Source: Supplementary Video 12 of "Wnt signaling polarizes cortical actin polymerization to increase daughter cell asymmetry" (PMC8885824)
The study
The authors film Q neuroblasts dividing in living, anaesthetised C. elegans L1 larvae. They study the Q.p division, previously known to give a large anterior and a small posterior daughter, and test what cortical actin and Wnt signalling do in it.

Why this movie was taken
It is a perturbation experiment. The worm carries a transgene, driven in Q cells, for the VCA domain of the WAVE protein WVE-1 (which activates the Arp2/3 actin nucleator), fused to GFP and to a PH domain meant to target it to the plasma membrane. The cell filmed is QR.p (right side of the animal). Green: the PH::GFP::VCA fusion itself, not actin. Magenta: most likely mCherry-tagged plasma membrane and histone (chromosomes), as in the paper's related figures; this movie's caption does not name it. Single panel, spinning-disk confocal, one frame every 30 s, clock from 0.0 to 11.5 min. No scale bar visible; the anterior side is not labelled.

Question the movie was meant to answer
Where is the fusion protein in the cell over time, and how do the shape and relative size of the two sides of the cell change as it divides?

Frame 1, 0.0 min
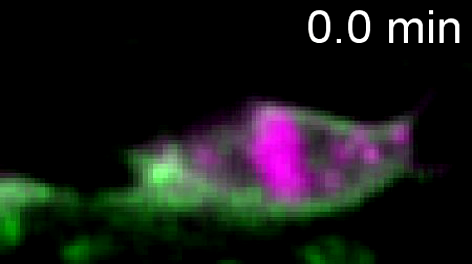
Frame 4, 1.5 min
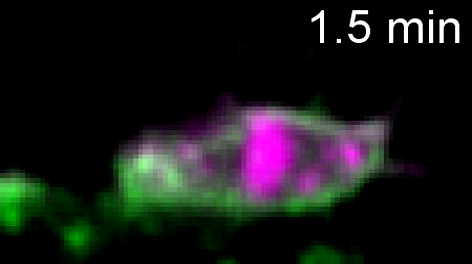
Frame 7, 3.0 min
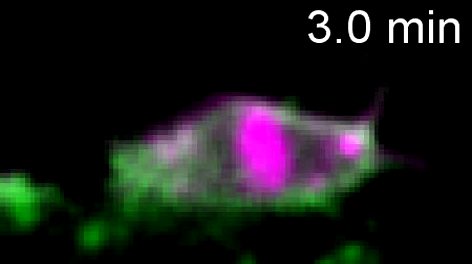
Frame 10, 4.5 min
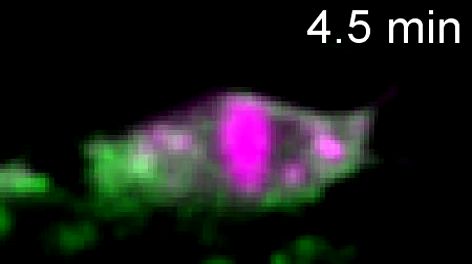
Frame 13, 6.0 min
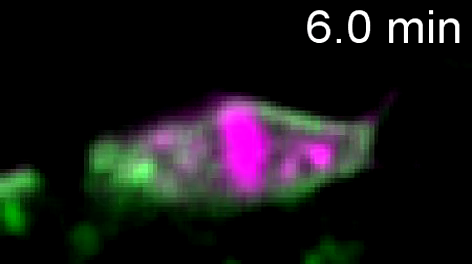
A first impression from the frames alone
Cortex poor in VCA fusion during metaphase is the same stretch that later swells into the dome. Through most of metaphase the free surface between plate and lobe carries mainly the membrane marker and little fusion. The free surface between plate and thread-bearing tip carries a clear fusion line. At 11.0-11.5 min the dome rises on the fusion-poor stretch. The notes link dome and low fusion only at the end; the frames suggest the difference existed minutes earlier. One inference is that more branched actin stiffens the other cortical stretches, so furrow pressure bulges the barest one. That would make VCA restrain expansion locally rather than push. A dome also forms in marker-only cells, so the fusion may simply avoid, or be diluted in, cortex that is already special. A shift between channels is less likely to explain it, because the same surface looks different on the two sides of the plate.

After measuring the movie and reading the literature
Apparent bare membrane does not predict the bulge
In the one cell filmed, the free surface looks poor in the actin-activating fusion before division, but it is blurred in both colours, and its poorest point hardly rises while the later bulge peaks over fusion-richer outline beside it.

Everything here rests on one cell, the only one filmed with this fusion, and nothing in the movie measures actin, myosin or tension.

The first reader saw that, before QR.p divides, its free surface between plate and lobe looks magenta while the surface between plate and tip carries a green line. That contrast is in the pixels: outer green/magenta ratio 0.50 against 1.11, lower in 18 of 18 metaphase frames.

Is it a bare membrane? The movie cannot say. The magenta membrane edge is twice as wide on that stretch, 11.9 against 5.8 px, in 18 of 18 frames, as a tilted or defocused surface would give. Green comes up to nearly the same level slightly deeper, although this could be fusion inside the cell. With a tip-based shift of 1-2 px, the contrast almost vanishes when 30 px are averaged, but in the outer 14 px it survives all corrections in 16-18 of 18 frames. So I favour optics at about 60% and leave a true partial deficit at about 30%.

Does the bulge rise on that stretch? Only in part. The fusion-poorest point, about 40% along the outline from the lobe, moves -9 to +8 px. The largest rise lies at 7-22%, largely where metaphase fusion is higher. The flank near 25% is both fairly poor and rising, by 9-25 px. Across the lobe half, metaphase ratio and later rise correlate positively in 48 of 48 analysis settings, opposite to the prediction. These settings share one cell. Over the whole upper outline the correlation is mixed, and a cruder polar map has the poor upper-left sector rising with a weak negative correlation; it mixes a rising flank with a sinking apex. Cortex may also flow between frames, so material identity is untested.

Around this, the evidence favours an ordinary dome. Marker-only cells form one. The source paper's Fig. 4c, by eye the same cell, shows a faint left surface at 0 s but green along it at 90 s and around the dome at 150 s, though the movie's ratio stays low at that stage. Wild-type anterior cortex is actin-rich and expands; without wve-1 it does not. In fly sensory precursors, branched actin flattens the cortex and enlarges the daughter.

The contrast is seen, its cause is not settled, and the claimed identity of bare stretch and dome is not found. The paper reports no local comparison, and none is established here.

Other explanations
1. True partial deficit of membrane fusion, no role in the dome: about 30%. For: outer contrast 18/18 with tip-based shift; Fig. 4c 0 s panel is faint there. Against: no edge-on membrane to read.
2. Lateral channel shift alone: about 7%. For: chromatin hole offset. Against: tip and spike-top registration; 16/18 frames keep contrast at (4,6); shift cannot double the magenta edge width.
3. VCA restrains cortex and the barest part bulges: about 3%. For: poor flank at u .22-.30 rises; polar sector result; marker-only domes. Against: sign opposite in 48/48 settings; branched actin enlarges fly SOP daughters. Tension, actin and myosin untested here.
4. Dilution during swelling: cannot explain metaphase; late ratios 0.44 v 0.63 are contaminated by chromatin magenta.

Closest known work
PMC8885824 (opened): same movie; pole-level actin drives anterior expansion; no within-pole map. PMC9928585 (opened, passages; nearest mechanism): fly SOP, local WAVE/branched actin flattens contour and enlarges the daughter, blebs larger at the larger pole; tests by optogenetics what is only guessed here, and its sign goes against restraint. PMC10331462 (opened, passages): fly neuroblasts, Arp2/3 inhibition reduces apical expansion. PMC11125515 (opened, passages): Q.p NMY-2 not asymmetric. PMC7028084 (abstract only): partial Arp2/3 loss causes blebbing in T cells, nearest support for weak-cortex bulging. Left as new: nothing established.

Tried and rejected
Polar-angle map: went partly against my reading; fixed angles about a moving centroid mix the sinking apex with the rising flank, so it is reported but not relied on. Averaged 20-80% magenta rise showed little difference (18.1 v 15.5 px) because chromatin raises the interior; replaced by per-column edge widths along the normal. Lobe cross-correlation hit search limits. Chromatin-hole fit failed after frame 19. A check lost the plate in frames 21-24. First-peak lag in frames 19-24 turns negative near the plate while averaged profiles still lag; not used. A green-offset explanation alone does not erase the outer contrast.

